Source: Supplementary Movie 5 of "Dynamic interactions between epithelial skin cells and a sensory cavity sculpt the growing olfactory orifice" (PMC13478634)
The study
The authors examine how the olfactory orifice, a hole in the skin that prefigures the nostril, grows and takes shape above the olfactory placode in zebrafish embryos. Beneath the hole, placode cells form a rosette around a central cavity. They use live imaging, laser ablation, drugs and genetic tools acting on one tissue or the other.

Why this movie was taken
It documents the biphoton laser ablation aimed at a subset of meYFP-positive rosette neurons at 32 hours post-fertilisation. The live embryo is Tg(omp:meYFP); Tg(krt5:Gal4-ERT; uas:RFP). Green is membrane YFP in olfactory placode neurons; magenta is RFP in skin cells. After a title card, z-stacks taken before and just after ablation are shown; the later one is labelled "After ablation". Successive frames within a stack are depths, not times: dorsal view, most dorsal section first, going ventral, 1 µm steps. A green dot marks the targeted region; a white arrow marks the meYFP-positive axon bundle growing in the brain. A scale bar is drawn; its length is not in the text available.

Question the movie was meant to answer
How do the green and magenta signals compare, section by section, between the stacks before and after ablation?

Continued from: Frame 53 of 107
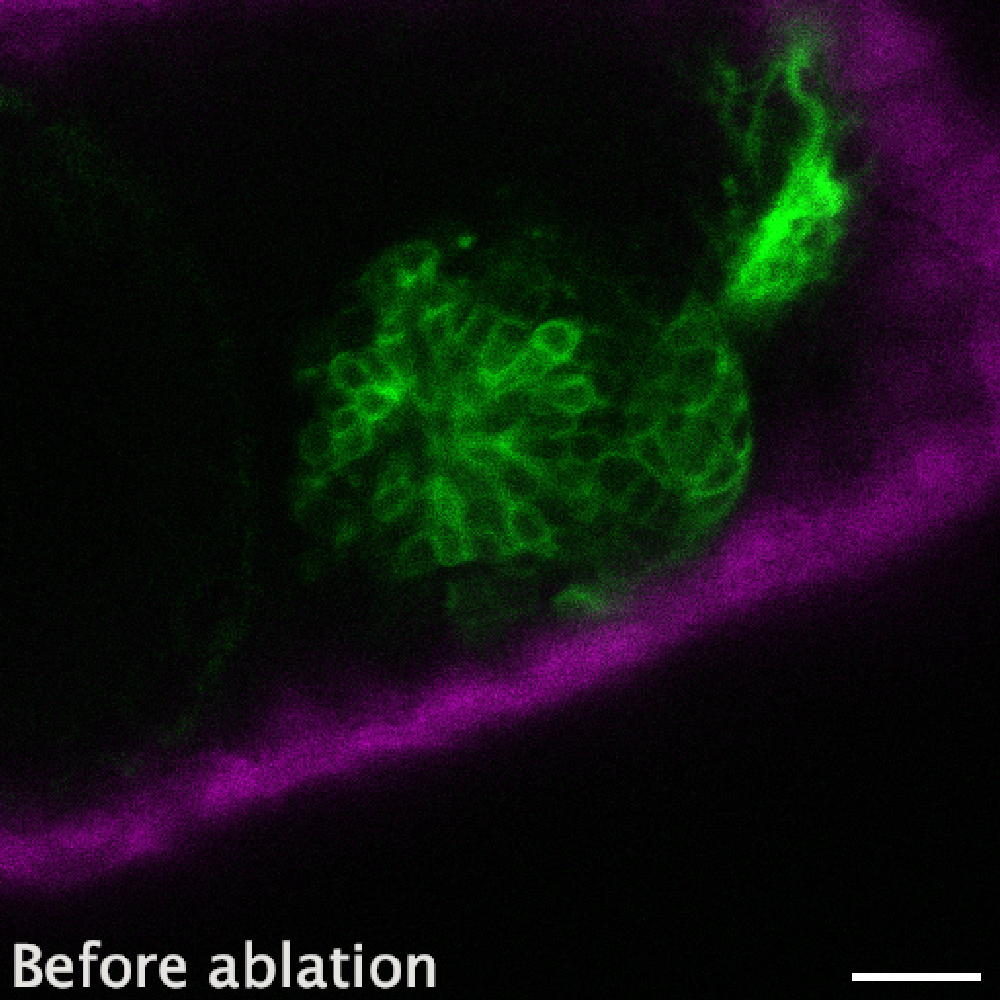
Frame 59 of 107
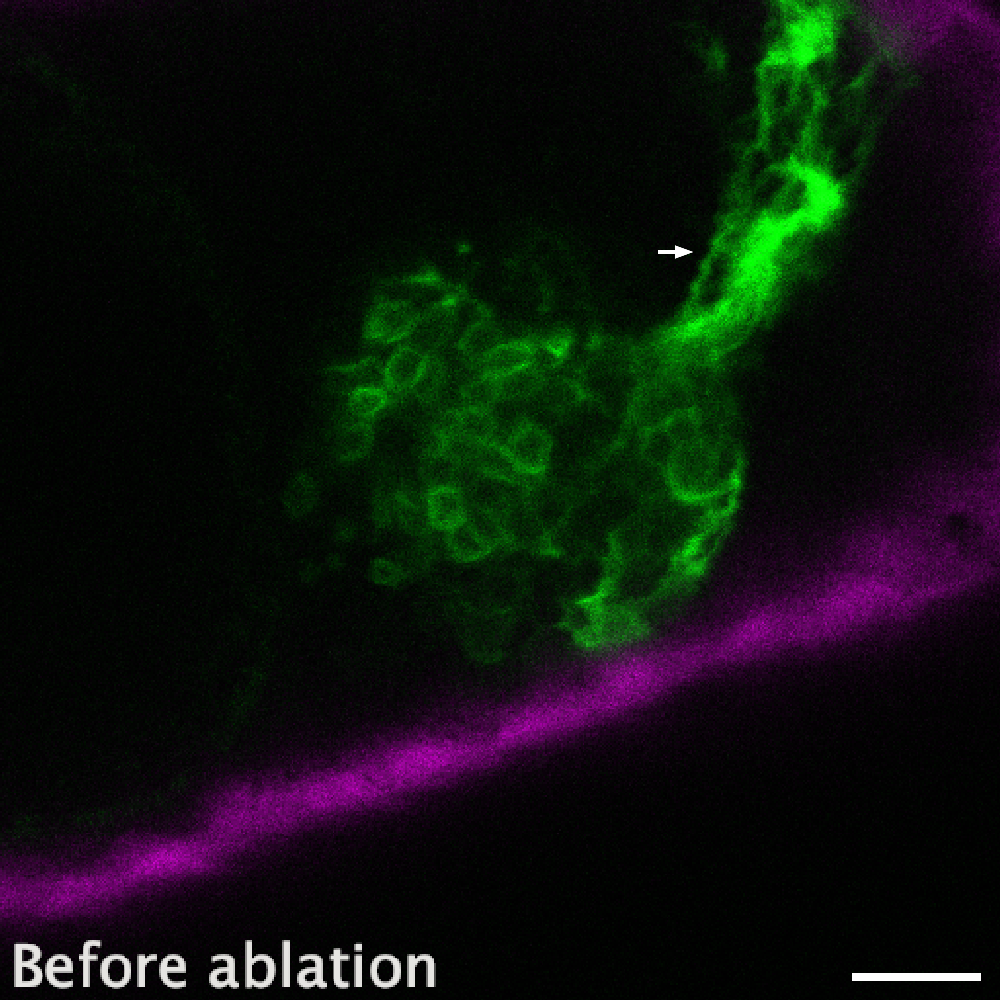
The placode neurons connect to the brain at this depth. Over 6 µm, the meYFP meshwork extends back as a tapering bundle and meets the second cell group, supporting the earlier guess that the join lay deeper; the arrow identifies it as the axon bundle. Axons are probably gathered into one tight exit, then spread in the brain, where strands part around unlabelled spaces, perhaps brain cells.

In the rosette, the converging dendrites and dim centre give way to scattered closed membrane outlines. The plane has passed below most of the apical meeting point and now cuts cell bodies at many angles.

Along the second group's curved border, meYFP thickens into strands reaching toward a labelled structure beside the skin. These could be axons following the placode's basal surface or flattened neurons; the structure may be a cell with a process. RFP is now confined to the head margin, so no skin overlaps the rosette here.

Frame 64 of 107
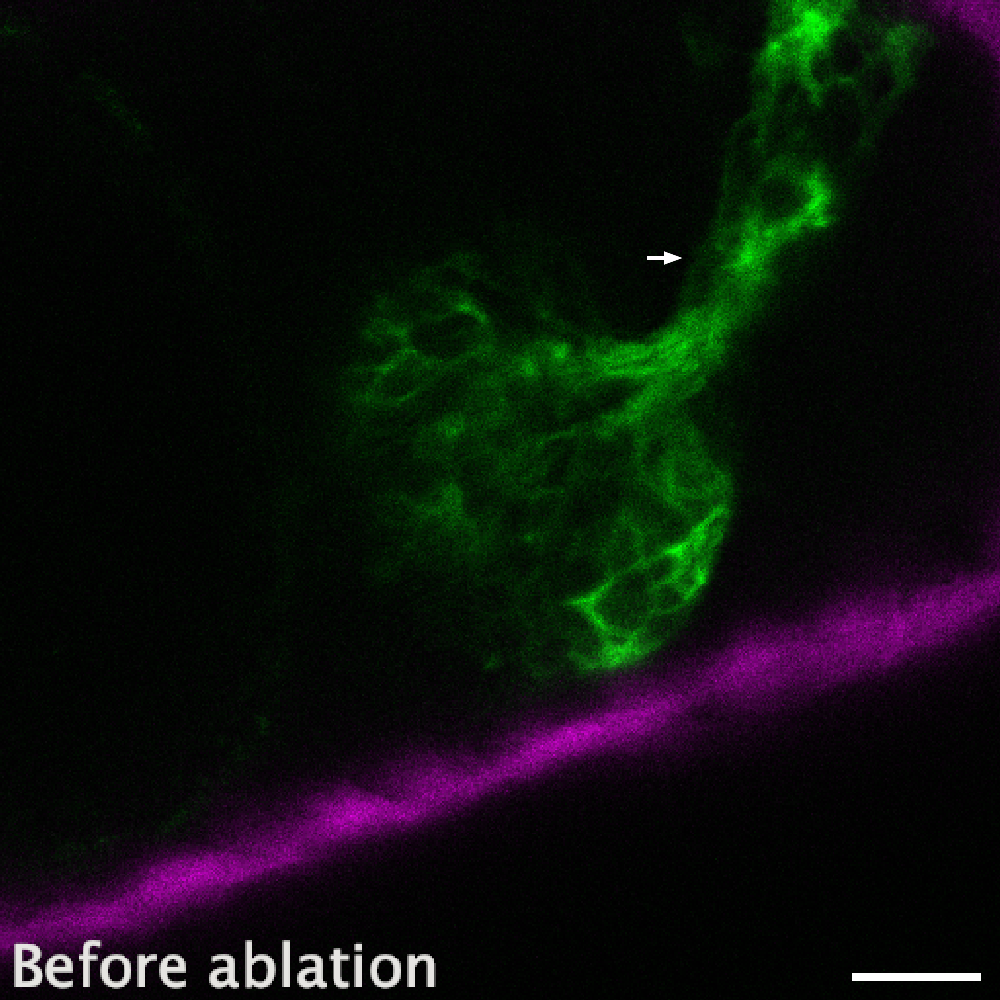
The placode's axons gather into the bundle: 5 µm deeper, the meYFP bundle no longer stops at the placode's edge but divides into at least two roots inside it. One follows the brain-facing side of the rosette, with small YFP dots in line that are probably axons cut across; the other fans in beneath the rosette. This supports a single shared exit, where axons from different sectors probably fasciculate before entering the brain.

Most rosette cell outlines blur into faint, fibrous signal, as expected where the plane leaves the cell bodies for their basal sides and axons. Irregular outlines remain on the side farthest from the skin.

Beside the skin, the labelled structure opens into bright membranes around several cell-sized dark spaces, so a single cell with a process now looks unlikely. These could be strongly expressing neurons or processes wrapping unlabelled cells. RFP remains a separate skin layer alongside.

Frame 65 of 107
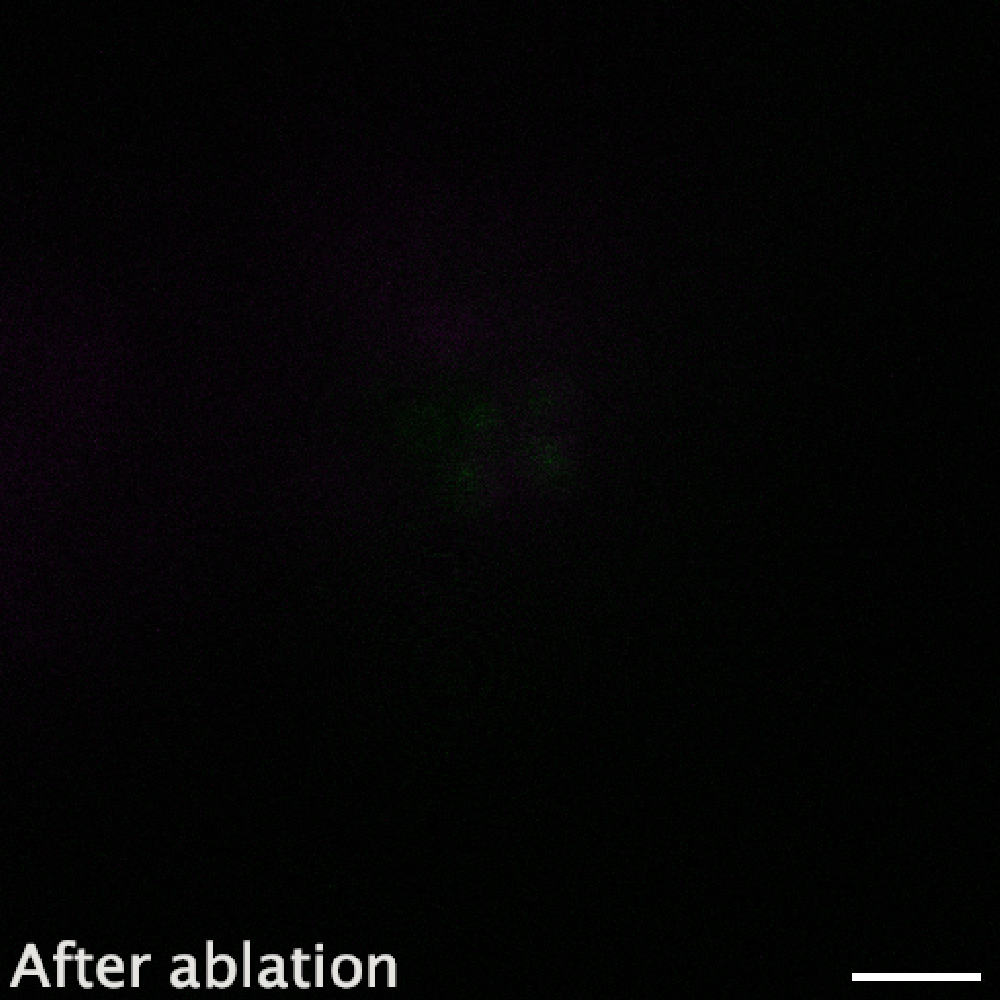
The laser has now been applied, but this section cannot yet show what it did to the rosette. The stack restarts at the dorsal surface, above most of the placode, so the disappearance of the axon bundle, cell bodies and deep skin layer since the last section reflects depth, not cell death.

The comparable view is the start of the first stack, and most of the surface looks the same: faint YFP patches lie in the same places beside diffuse krt5-driven RFP, with no resolved skin cells. Their persistence suggests that the superficial material was largely spared. They have no RFP counterpart above the surrounding haze, so surface material and neuronal tips both remain possible.

One thing differs. A faint, rounded YFP body now sits beside the patches, in the area that was dim at this depth before, with about half as much signal again. It could be material that the ablation has brought to the surface. Whether the orifice rim is intact, and which rosette neurons were hit, must be judged at matching deeper levels.

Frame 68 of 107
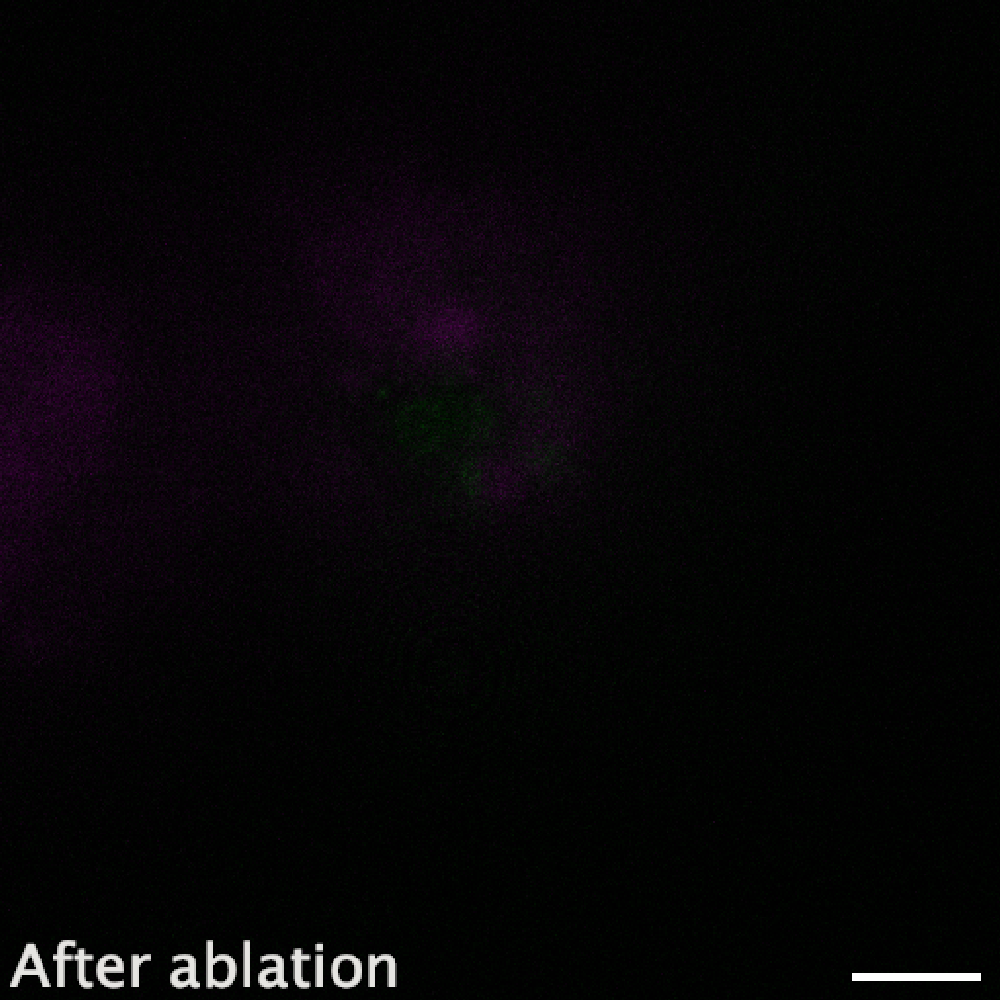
The skin over the placode begins to come into focus, with no sign of superficial damage, but the material above it has changed. Over 3 µm, krt5-driven RFP strengthens in the large patch to one side of the neurons and in smaller patches bordering the YFP cluster, including a compact bright one that is probably a strongly expressing skin cell. A small YFP spot also sharpens beside a faint RFP patch, as one did in the first stack, which suggests these sections are at similar depths.

Beside the older patches, a rounded, grainy YFP disc grows clearer, with almost no RFP. The same place at the matching depth before ablation carried about half this signal and showed no disc, so the disc is new. It lacks the outline of an intact neuron in place; membrane debris or a swollen fragment from ablated neurons is a reasonable guess, though surface material shifted by the procedure is possible. The orifice rim and rosette still lie deeper, so neuronal loss cannot be judged.

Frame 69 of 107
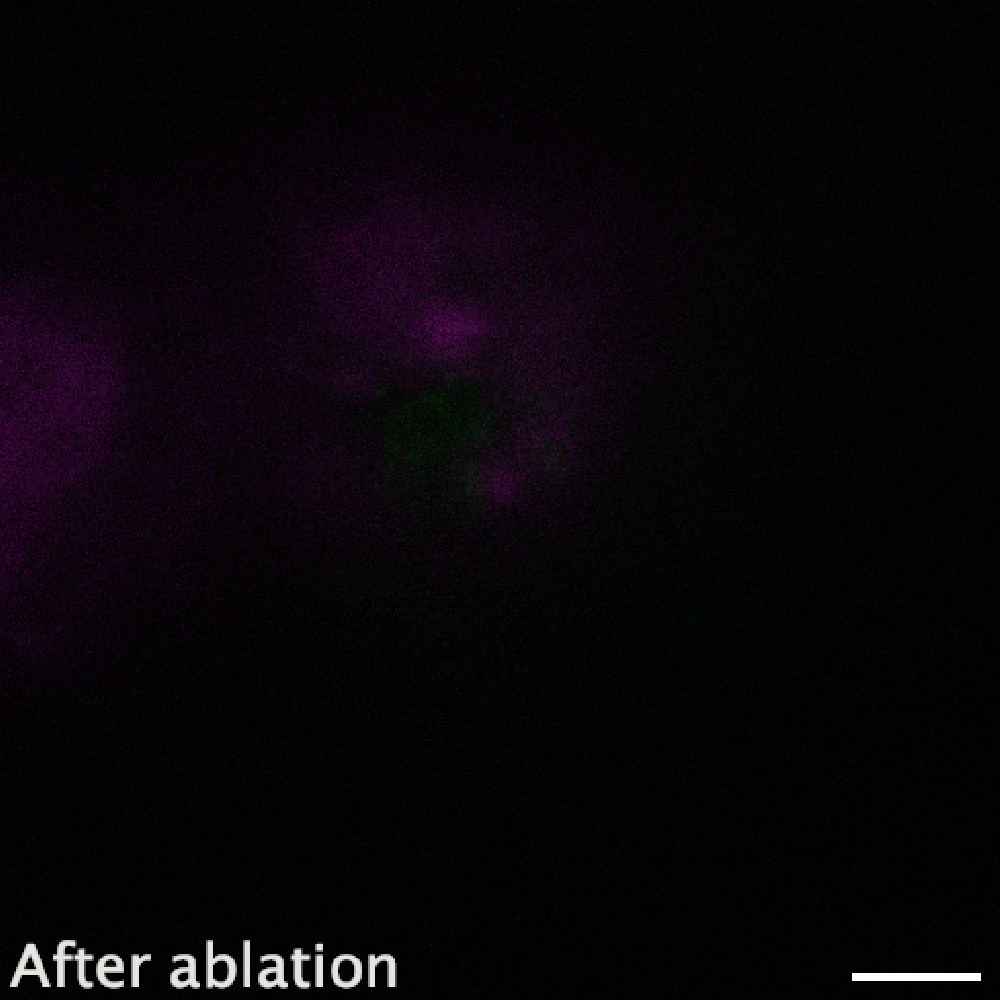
Skin cells come further into focus 1 µm deeper and still look intact, but their order has shifted: the skin over the placode now appears ahead of the lateral skin. The krt5-driven RFP rises in the compact bright cell and in the skin around the YFP disc, while the large lateral patch, which led clearly at this depth before, is now less dominant. The skin over the placode may therefore sit slightly higher than it did. The small YFP spot beside the faint RFP patch fades almost completely, just as its counterpart did one step deeper in the first stack, which strengthens the match in depth between the two stacks.

The disc keeps its brightness without sharpening into neuronal outlines. It therefore probably lies near this plane, above the rosette, rather than being blur from deeper neurons. The skin signal remains weak where the disc sits, perhaps an early hint of the orifice, but no rim can be traced. No rosette neuron is in focus, so this section says nothing yet about the ablation.

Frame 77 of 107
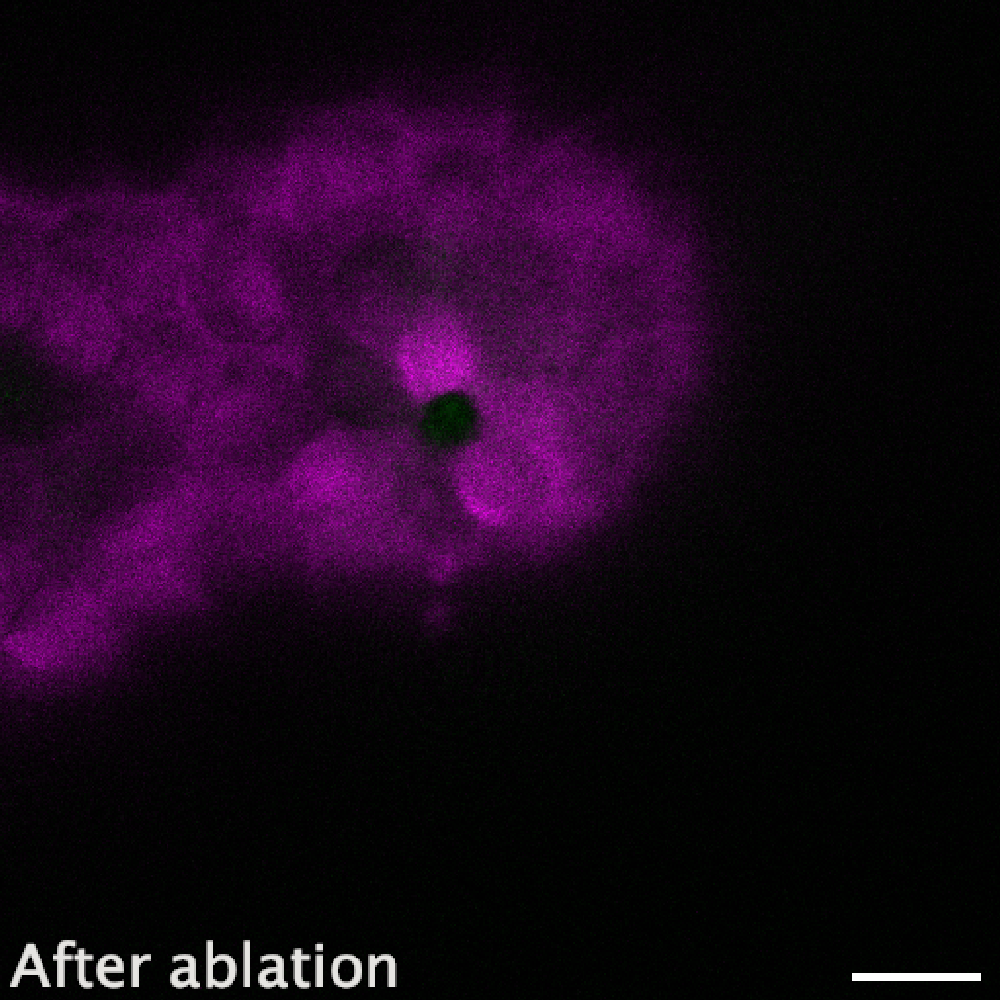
The skin still encloses a small, rounded olfactory orifice after the laser, so the ablation has not torn the rim or collapsed the opening. Over 8 µm, krt5-driven RFP fills in as a continuous sheet around a compact hole whose width is within about 5% of that at the same depth before. The rim keeps its mosaic of strongly and weakly labelled cells, including the bright cell directly beside the hole. The skin is not quite undisturbed: over the placode it comes into focus about 2 µm shallower than before, while skin farther to the side has not risen. A local rise suggests that swollen tissue below is lifting it, rather than the embryo having tilted.

In the mouth of the orifice, the YFP disc resolves into small rounded bodies around a bright core, nearly five times the signal present there before ablation at its peak, then dims as the hole's own faint YFP returns. It carries no matching RFP. This is probably membrane from damaged neurons expelled through, or bulging into, the opening, though the movie does not show it arriving. Neuronal loss must be judged deeper.

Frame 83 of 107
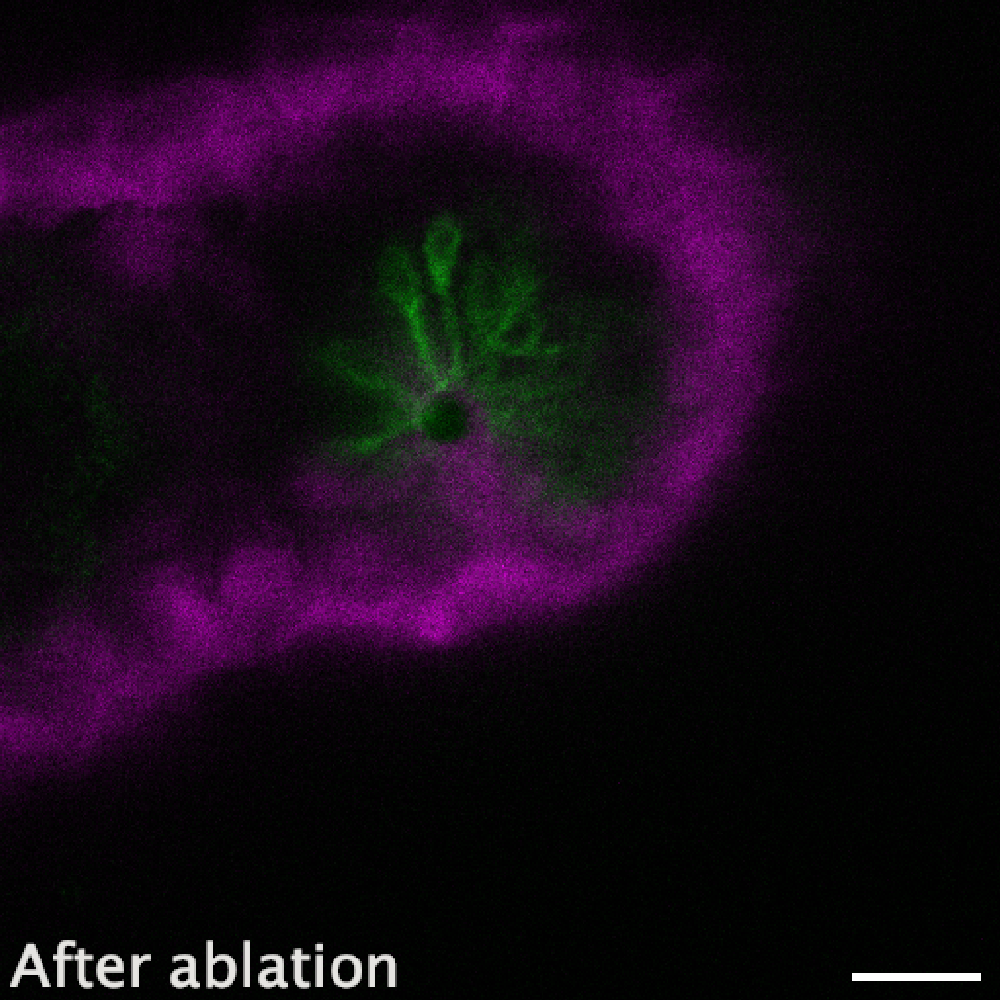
Rosette neurons away from the targeted side have survived the laser, but one sector is already depleted at the orifice. Over 6 µm, meYFP appears first as one streak just beyond the brightest rim cell, then extends inward as that cell's RFP fades, which suggests that the skin cell overlies the dendrite's tip. The streak ends in a rounded, membrane-outlined cell body with another neuron beside it, and further dendrites converge on the side away from the head's margin, with YFP much as before.

Toward the head's curved margin and the brain, over about a third of the circle, YFP near the hole is roughly 20–45% lower than at matched depth. The bright bundle of dendrites that reached the rim there is replaced by diffuse haze and displaced outlines. Those dendrites were probably destroyed or pushed aside; the preserved YFP opposite argues against general bleaching.

The hole stays round and tapers by about a fifth, somewhat less than before ablation, so at this depth it is about a tenth wider. If the neurons help hold the rim open, losing one sector has not closed it. Where RFP still covers one side, neurons were also hidden before.

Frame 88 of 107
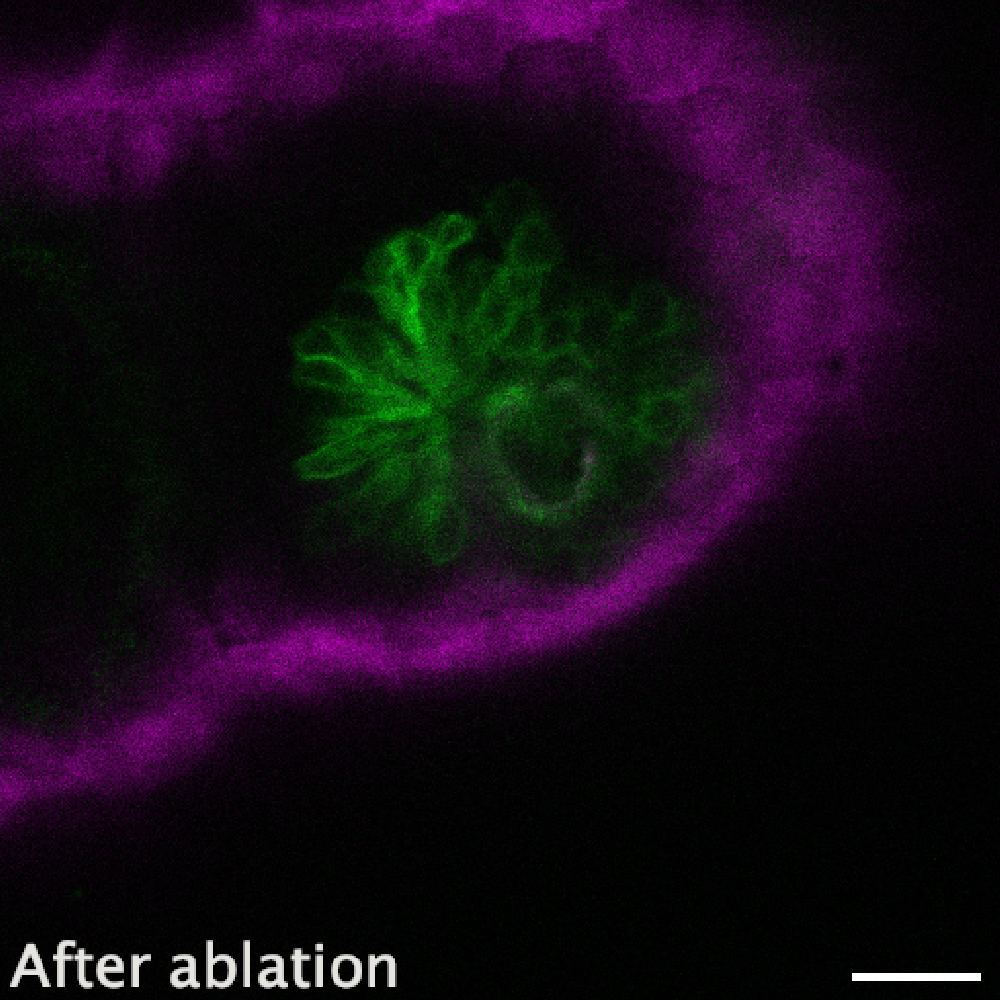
The laser lesion now appears within the rosette itself. Over 5 µm, a round shell two to three cell bodies across sharpens just beside the rosette's centre, on the side toward the head's curved margin, where dendrites and neurons lay before ablation. Few neuronal outlines can be made out inside it, only dim haze, so several neurons or their dendrites have probably been destroyed there. The shell emits in both the YFP and RFP channels, which suggests broad autofluorescence from laser-damaged material, perhaps around a gas bubble, rather than skin cells. Bleaching alone would not produce such a shell.

The damage looks local. Bipolar neurons in the other sectors keep sharp membranes and still converge on the centre, and more emerge toward the nearby skin as its RFP withdraws, as before ablation. The second cell group also persists beyond the lesion. The dark centre of the rosette fills with dendritic signal about 3 µm deeper than before, as expected if the targeted sector no longer contributes, so the clear channel runs further down. The skin stays continuous but bulges over the lesion, so its cells look spared although the sheet has been pushed.

